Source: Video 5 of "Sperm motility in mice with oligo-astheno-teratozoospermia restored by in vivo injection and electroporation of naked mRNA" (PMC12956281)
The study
The authors inject naked mRNA into the testes of living adult mice through the rete testis, apply electric pulses (electroporation) so that cells take it up, and test what this does in males lacking the gene Armc2. Untreated Armc2 knockout males are sterile; their sperm have short, thick or coiled flagella and do not move.

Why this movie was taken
It is one of a set of sperm recordings covering wild-type, untreated knockout and treated knockout males. Here an Armc2 knockout testis was injected with Armc2 mRNA and electroporated; Videos 5 and 6 share one caption, 'days 21 and 35, respectively', so this is probably day 21. The cauda epididymis was cut open in M2 medium, cells swam out for 10 min at 37°C, and the suspension was filmed at 37°C in an 80 µm deep chamber with a computer-assisted sperm analysis system (Hamilton Thorne; stated acquisition 60 Hz). No fluorescent marker: cells are bright on grey. The blue rectangle and logo are overlays. No clock or scale bar; the first and last frames show different cell arrangements, so the field may change.

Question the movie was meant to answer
What do the sperm of a treated knockout male look like, and do any of them move, and how?

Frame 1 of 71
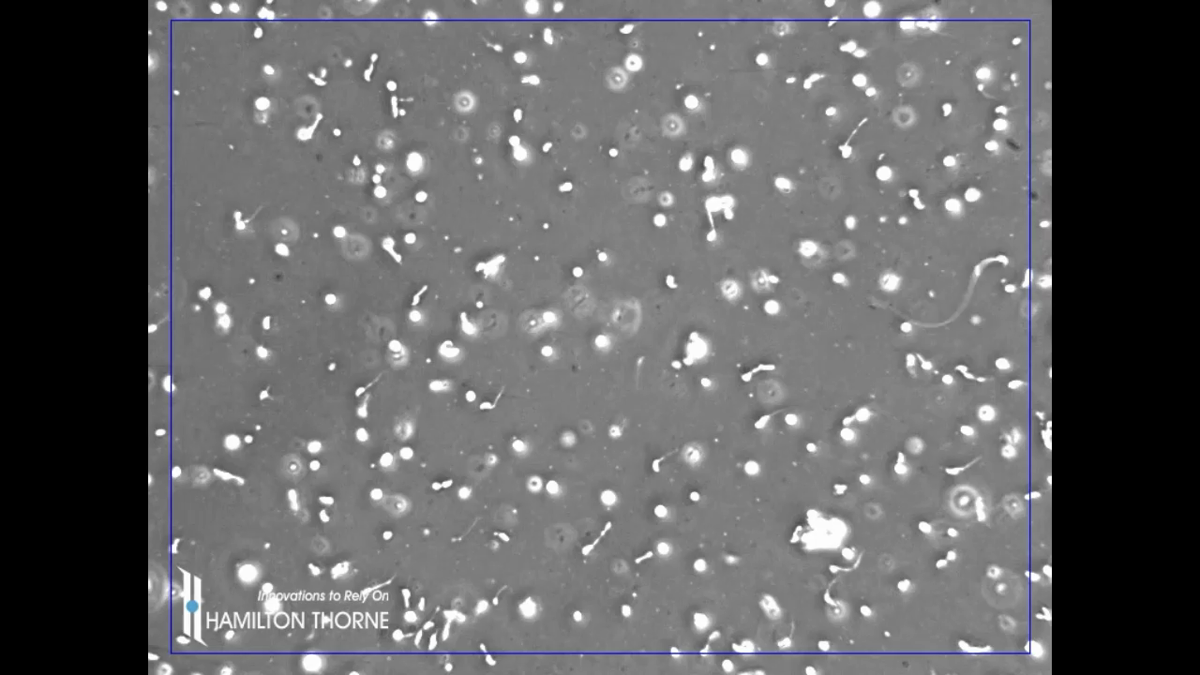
The fluid holds the output of an Armc2 knockout testis that received Armc2 mRNA, after storage in the cauda epididymis. A normal mouse sperm has a hooked head and a flagellum over 100 µm long, in which dynein motors slide the microtubule doublets of the 9+2 axoneme; the central pair and radial spokes help coordinate that sliding into a travelling bend. In Chlamydomonas, ARMC2 is an adapter that loads radial spokes onto intraflagellar transport. Spermatids build the tail in the testis, so the mRNA would have to be translated while a cell is still assembling its axoneme. At about day 21, cauda sperm were probably spermatids around the time of injection.

Most cells with a recognisable tail still look mutant: their flagella are short, thick or bent stubs. They lie among many round bodies, probably shed germ cells, residual cytoplasm or detached heads, which suggests poor sperm production. One sperm stands apart, with a long, thin flagellum in a smooth, open curve. That tail length is what rescue would predict, in a small minority of cells, as expected if few spermatids took up mRNA. A single frame cannot show whether it beats, so the next test is whether that curve changes shape and carries the head forward.

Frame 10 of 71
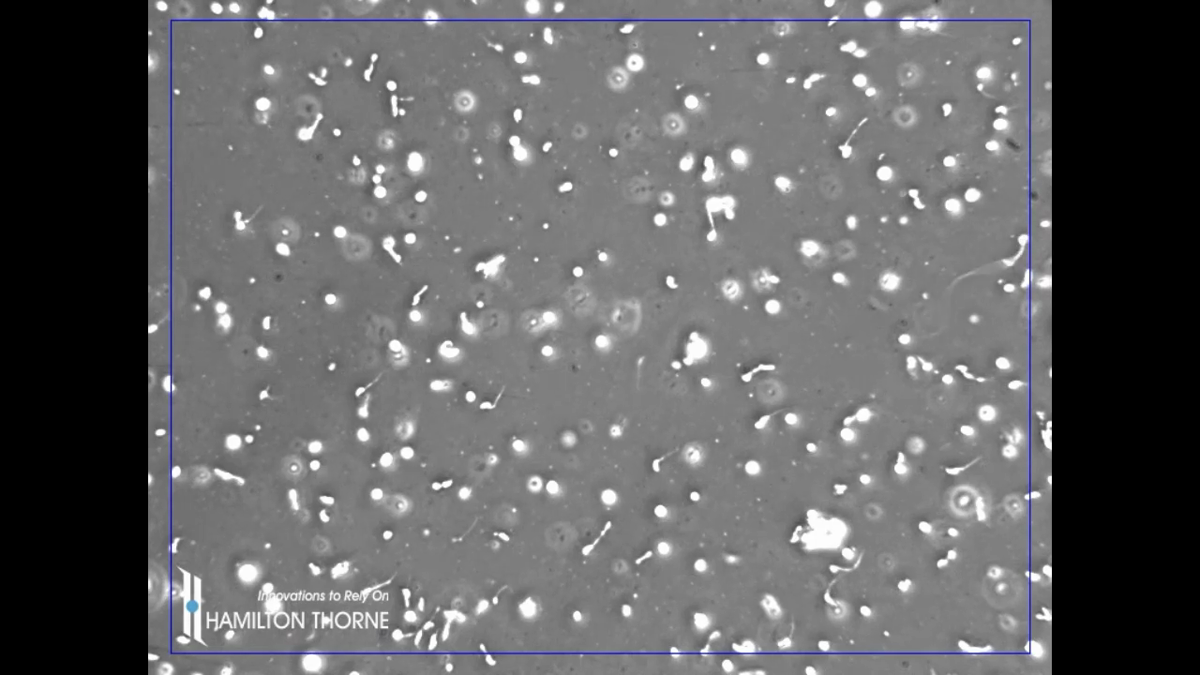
The long-tailed sperm is alive and swimming: its flagellum bends one way, then the other, and the cell advances head first by roughly a sixth of its tail length. Its open S-curve returns about every four frames, near 15 beats per second if these are consecutive 60 Hz frames. Bending on alternate sides requires dyneins to take turns sliding doublets on opposite sides of the axoneme, using ATP; such regular reversals suggest that the spoke and central-pair control is working. The head swings with each beat, as expected when the tail drives it.

Drift in the fluid cannot explain this, because the stubby mutant-looking cells keep their places and shapes. Only small bodies within reach of the beating tail move: one round body is pushed aside by about a twentieth of the tail length, and a smaller one rocks to and fro as the tail passes, so the flagellum is doing work on its surroundings. Since untreated knockout sperm do not move, this cell fits ARMC2 having been restored while its tail was being built, though the movie does not show the protein.

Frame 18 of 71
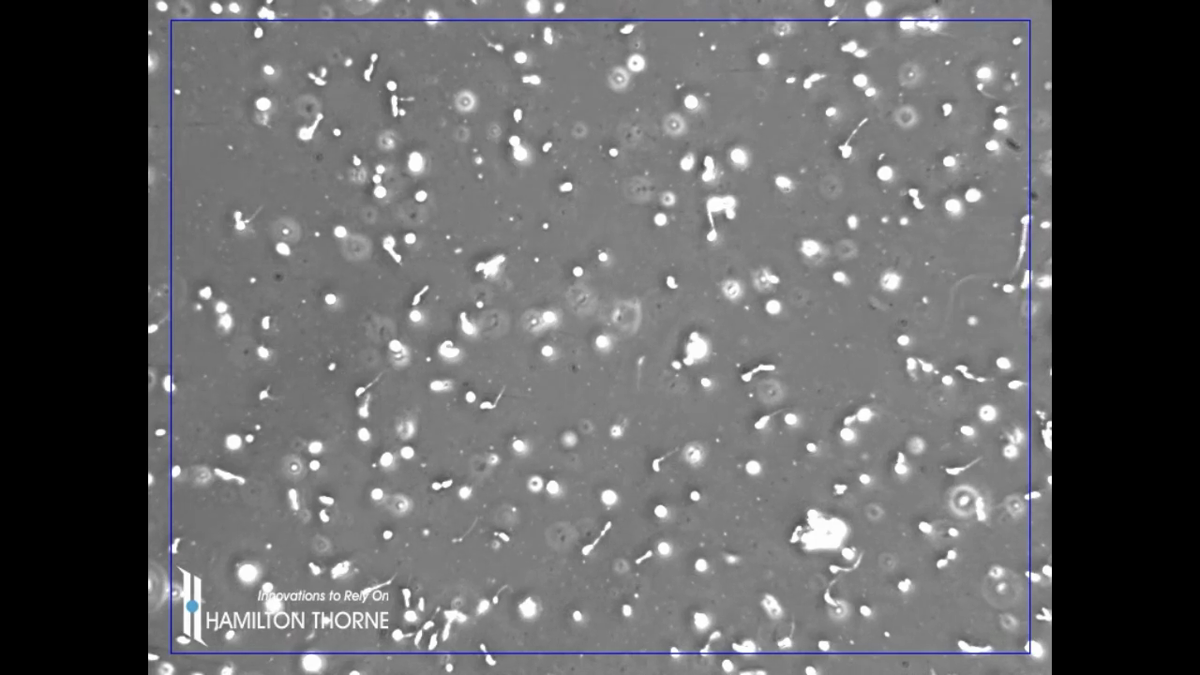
The rescued-looking sperm keeps swimming at a steady pace, moving head first by another tenth or so of its tail length in eight frames. If these are consecutive 60 Hz frames and its tail is a normal 120 µm or so, it covers around 100 µm per second.

Its midpiece swings between lying along the swimming path and slanting across it, every three to four frames, while the head moves little sideways. The sharp bend starts close to the head and sits farther down the tail one frame later, so the axoneme appears to pass bends from base to tip. Such a wave pushes fluid backward and so drives the head forward; a tail that only twitched would make little net progress. Repeated, near-regular strokes also imply a continuing ATP supply, probably from midpiece mitochondria and glycolysis along the tail.

The stubby sperm still do not beat, although they share the same warm medium, so their failure probably lies in how their tails were built.

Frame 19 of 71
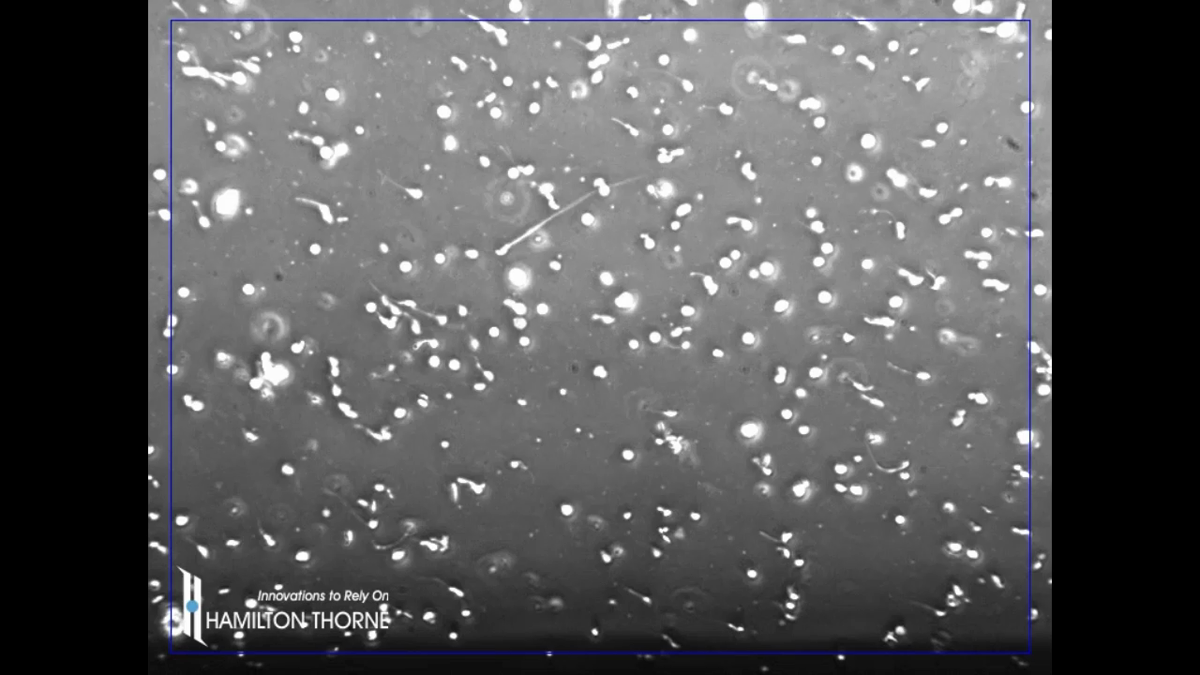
The recording has moved to another field, so these are different cells and the swimming sperm can no longer be followed; nothing here happened to it between frames. The new field again holds mostly mutant-looking sperm with short, thick or bent tails among many round bodies, so poor tail building is common in this sample rather than a local patch.

One cell again differs: its flagellum is slender, almost straight and roughly three to five times as long as the stubs, tapering away from what is probably the head. A second cell of this kind makes a one-off less likely and fits a few spermatids having made enough ARMC2 to extend their axonemes, though fields may have been chosen for such cells.

Length does not prove function. A straight tail could be a beat caught between bends, or an axoneme that is assembled but not moving. The following frames must show whether bends form and travel along it.

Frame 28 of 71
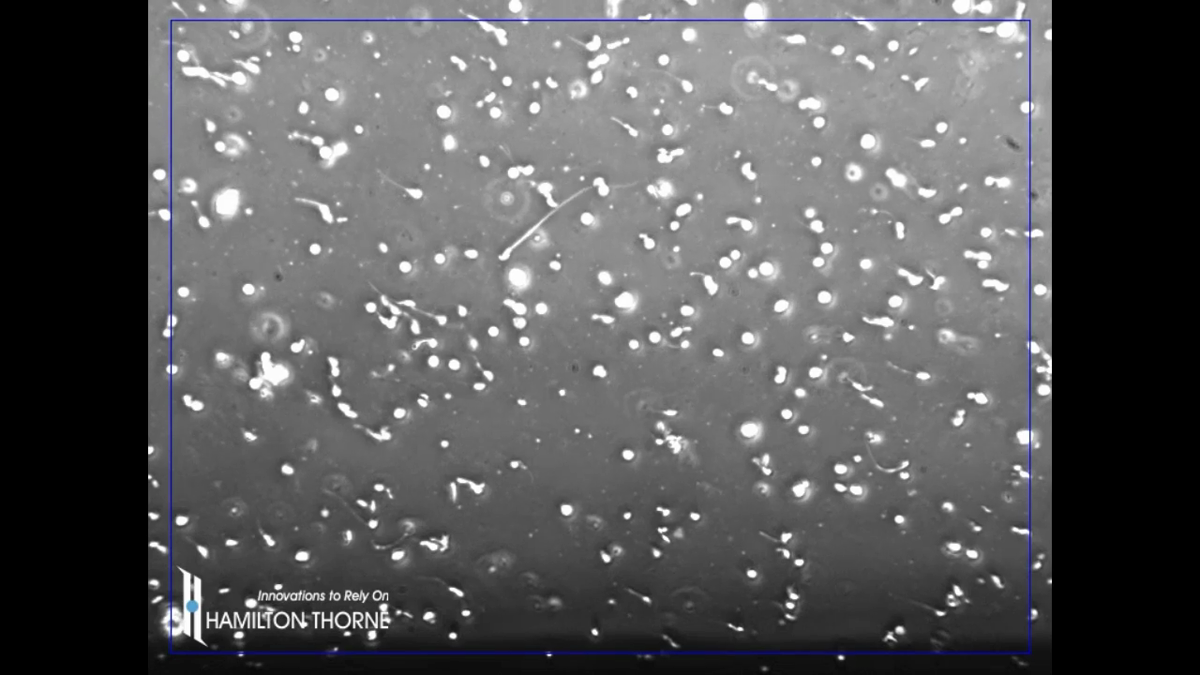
The second long-tailed sperm is alive, and its flagellum bends actively but barely carries the cell anywhere. The tail is nearly straight at first, arches within a single frame, stays more or less arched for several frames, straightens, then snaps into the same arch again near the end of the interval. So its dyneins can slide doublets quickly and have ATP. The arch forms toward the same side each time, with no clear bend the other way. That suggests an unbalanced beat, in which one half of the stroke is stronger than the other, unlike the alternating bends of the first swimmer.

The head only rocks a little across the tail axis, with no clear advance. The thin outer tail, beyond a two-lobed body it passes, sways less than the middle but does move, so it is hindered at most rather than firmly stuck there. Otherwise the axoneme may be only partly functional. Armc2 knockout mouse sperm are reported to lack the central pair (PMC13246696), so incomplete central-pair or spoke assembly would both fit, but the movie cannot separate these. The short-tailed neighbours keep their shapes and places, so flow is not bending this tail. Here, regained length and beating have not yet given progress.

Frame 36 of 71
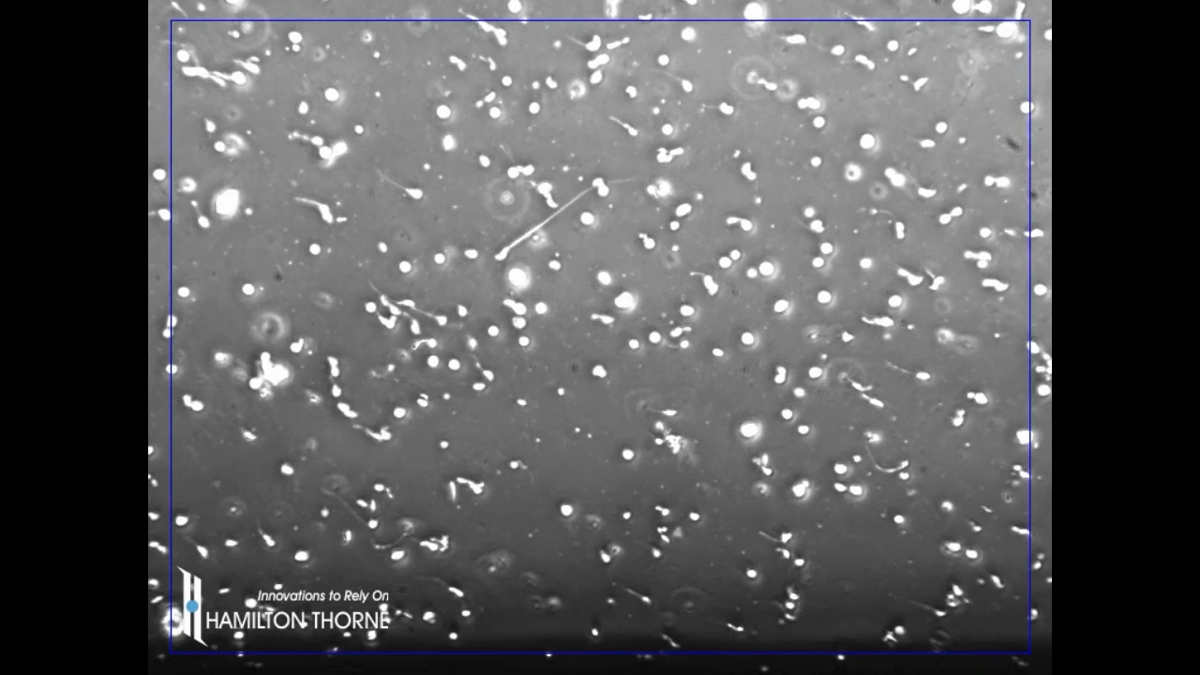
The second long-tailed sperm almost stops bending. Its tail relaxes from the last arch to nearly straight within about one frame and then stays close to straight, with only slight bows that are a small fraction of the earlier ones, one of them perhaps toward the other side. So its activity comes in bouts rather than as a steady rhythm, unlike the first swimmer. The dyneins could clearly bend this tail a moment earlier, so the pause suggests that bends are not being started reliably. Weak control by an incomplete central pair or spokes could do this, as could low ATP or drag; the movie cannot separate them.

The head ends slightly farther forward, by only one or two percent of the tail length. Part of that comes from the tail straightening, so true progress is at most a small fraction of the first cell's. The two-lobed body beside the outer tail does not move with it, so drag there remains possible.

The stubby neighbours still show no beating in the same medium, so this cell remains an exception: partial, intermittent motility, not yet effective swimming.

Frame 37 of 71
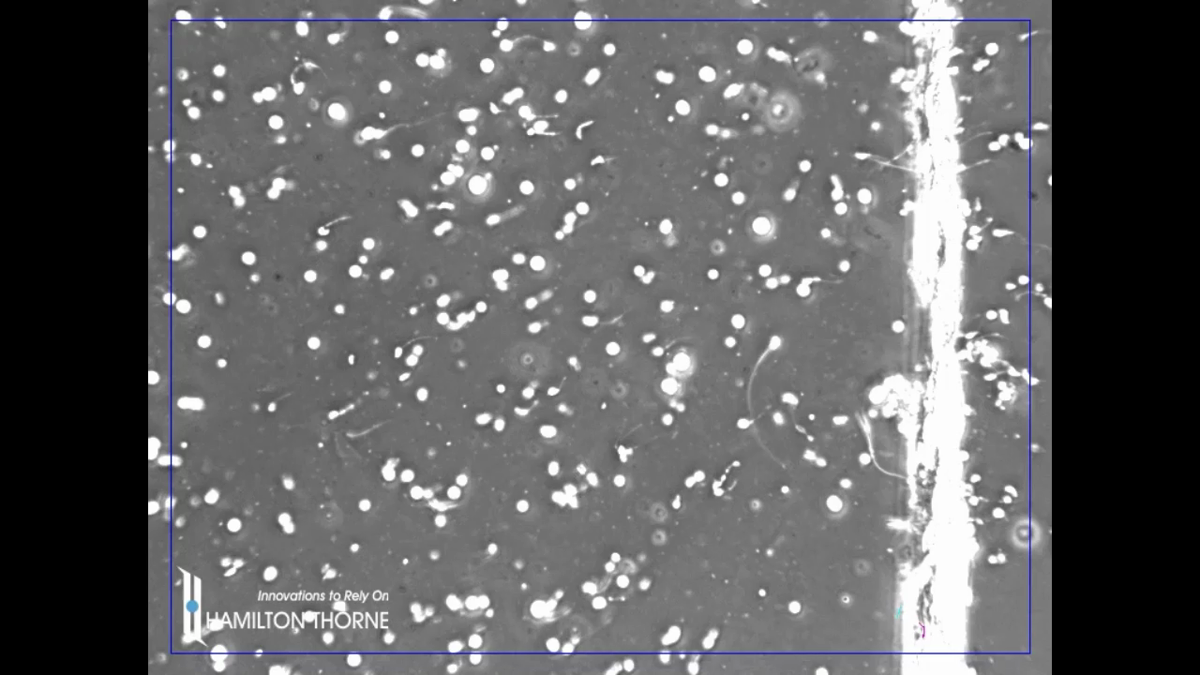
The recording has jumped to a third field, so the weakly beating sperm is gone and no cell can be followed across the change. Here too, round bodies and short-tailed, mutant-looking cells dominate, which again points to poor sperm production through most of this testis.

At least one sperm has built a long, slender flagellum, about as long as the second cell's and held in one smooth, open curve behind its head. A second long filament beside the bright strand ends in a splayed tip. That tip could be a head or tail moving during the exposure, or an axoneme fraying into its doublets and outer fibres. The strand is probably a fibre or tissue shred, since cells lie on both sides, and its attached cells may be trapped.

Long tails in three fields strengthen the case for repeated, rare rescue, though fields may have been selected. Whether the curved tail beats is still unknown: its bend must reverse or travel.

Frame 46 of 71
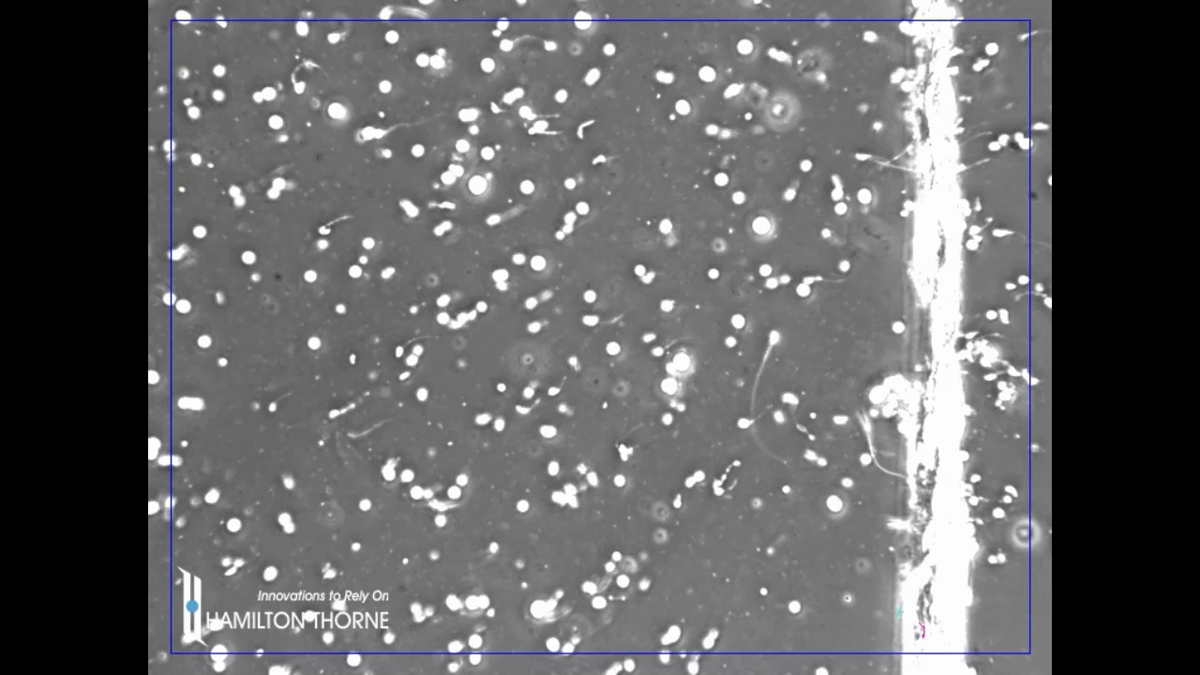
The third long-tailed sperm is alive and beats quickly, but the strokes are shallow and mainly on one side. The part of the tail nearest the head straightens from its C-shape in a single frame, bends back within the next one or two, and repeats this about every two to three frames throughout the interval, with the head rocking in step. If these are consecutive 60 Hz frames, that is roughly 25 beats per second. This is close to the fastest rhythm the frame rate can resolve, so the true rate is uncertain, but the dyneins clearly slide doublets fast and repeatedly, which makes simple lack of ATP unlikely. The bend never crosses to the opposite side, so one half of the stroke seems weak or missing.

The head creeps forward by about two percent of the tail length, and the outer tail shifts with it past a small body that hardly moves, so the cell is probably not firmly stuck there. A shallow one-sided stroke pushes little fluid, as could result from incomplete central-pair or spoke control.

The splayed filament beside the strand keeps its forked end in every frame, so the fork is a real structure rather than motion blur. The short-tailed neighbours stay still, which argues against flow.

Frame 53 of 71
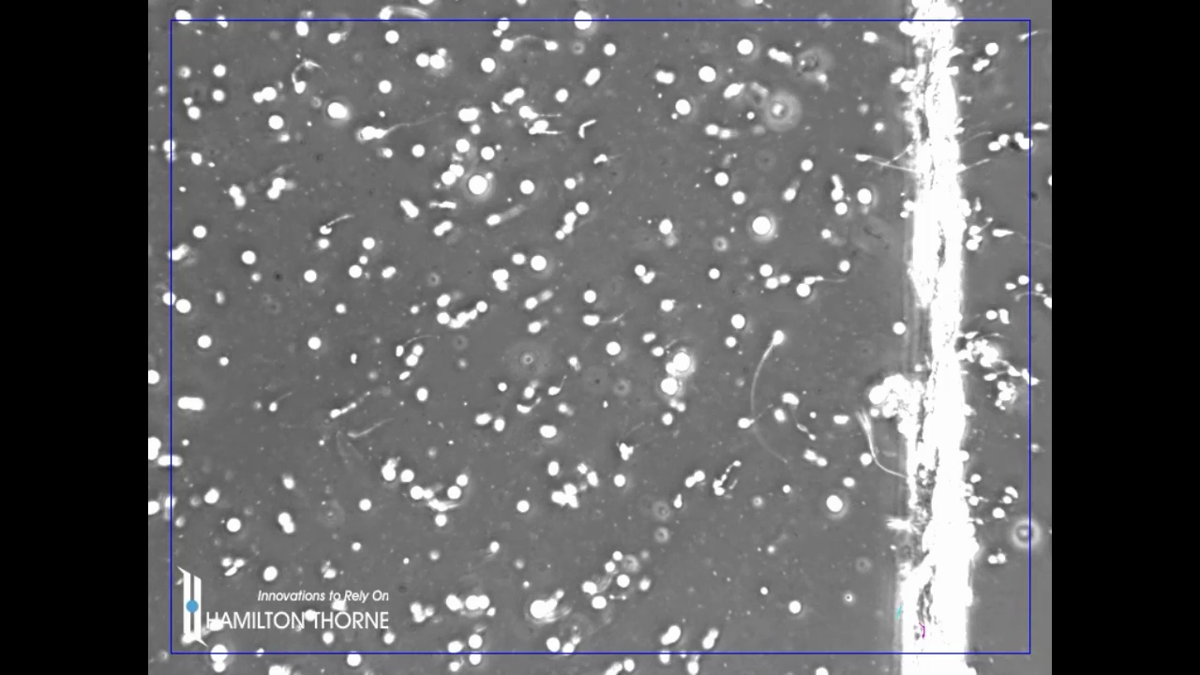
The third long-tailed sperm keeps up its quick, one-sided beat. The tail near the head goes back into the C on the same side in one frame, loosens over the next few, and then alternates between flatter and more curved to the end of the interval, about every two frames. The swings become somewhat shallower than before. No bend forms on the opposite side, so switching between the two sets of doublets is probably incomplete. Since mouse sperm without ARMC2 are reported to lack the central pair (PMC13246696), an incompletely restored central pair is one possible cause, sparse spokes another.

The cell creeps head first by another couple of percent of its tail length, and its outer tail moves with it relative to the small body it crosses. Progress is therefore real but far slower than the first swimmer's, as expected when shallow, unbalanced strokes give little thrust.

The splayed filament anchored to the strand also flexes: it shifts sideways by a small amount for two frames and then springs back, while the strand and the round body beside it stay in place. It may be a trapped tail that twitches, although something hidden in the strand could be tugging it. The short-tailed neighbours stay still.

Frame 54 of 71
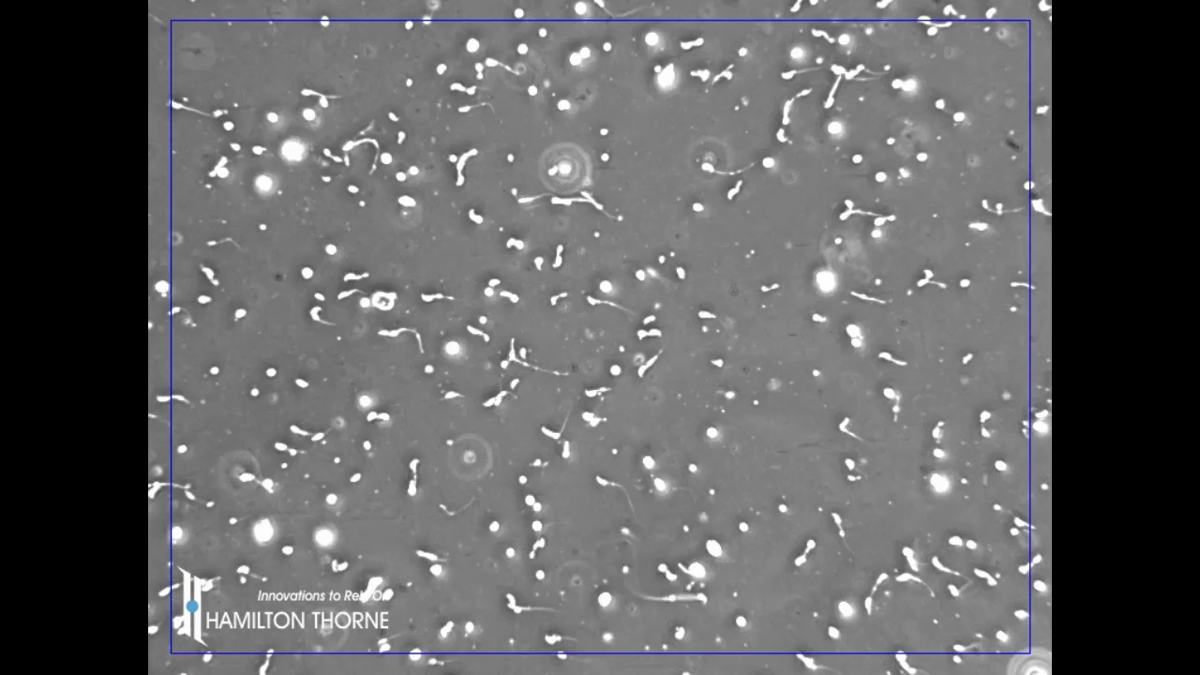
The recording has moved to a fourth field, so the third sperm's beat can no longer be followed and nothing here is a response of that cell. The new cells show the untreated defect more plainly: a larger share are recognisable sperm, and most carry short, thick, kinked or hooked tails. Their spermatids evidently began flagella but did not extend them normally, probably because they received too little ARMC2, or received it too late, to supply the growing axoneme.

One cell again differs. Its head and the thicker first part of its tail lie almost straight, and the thin outer tail, faint because it is probably out of focus, turns sharply aside and curves on. Followed to its end, this flagellum is about as long as those of the earlier long-tailed cells, if magnification is unchanged. A straight base with a strongly curved outer tail is what a bend travelling toward the tip would leave behind, but a fixed bend would look the same. A single frame cannot show beating, so the next test is whether that curve moves along the tail and the head advances.

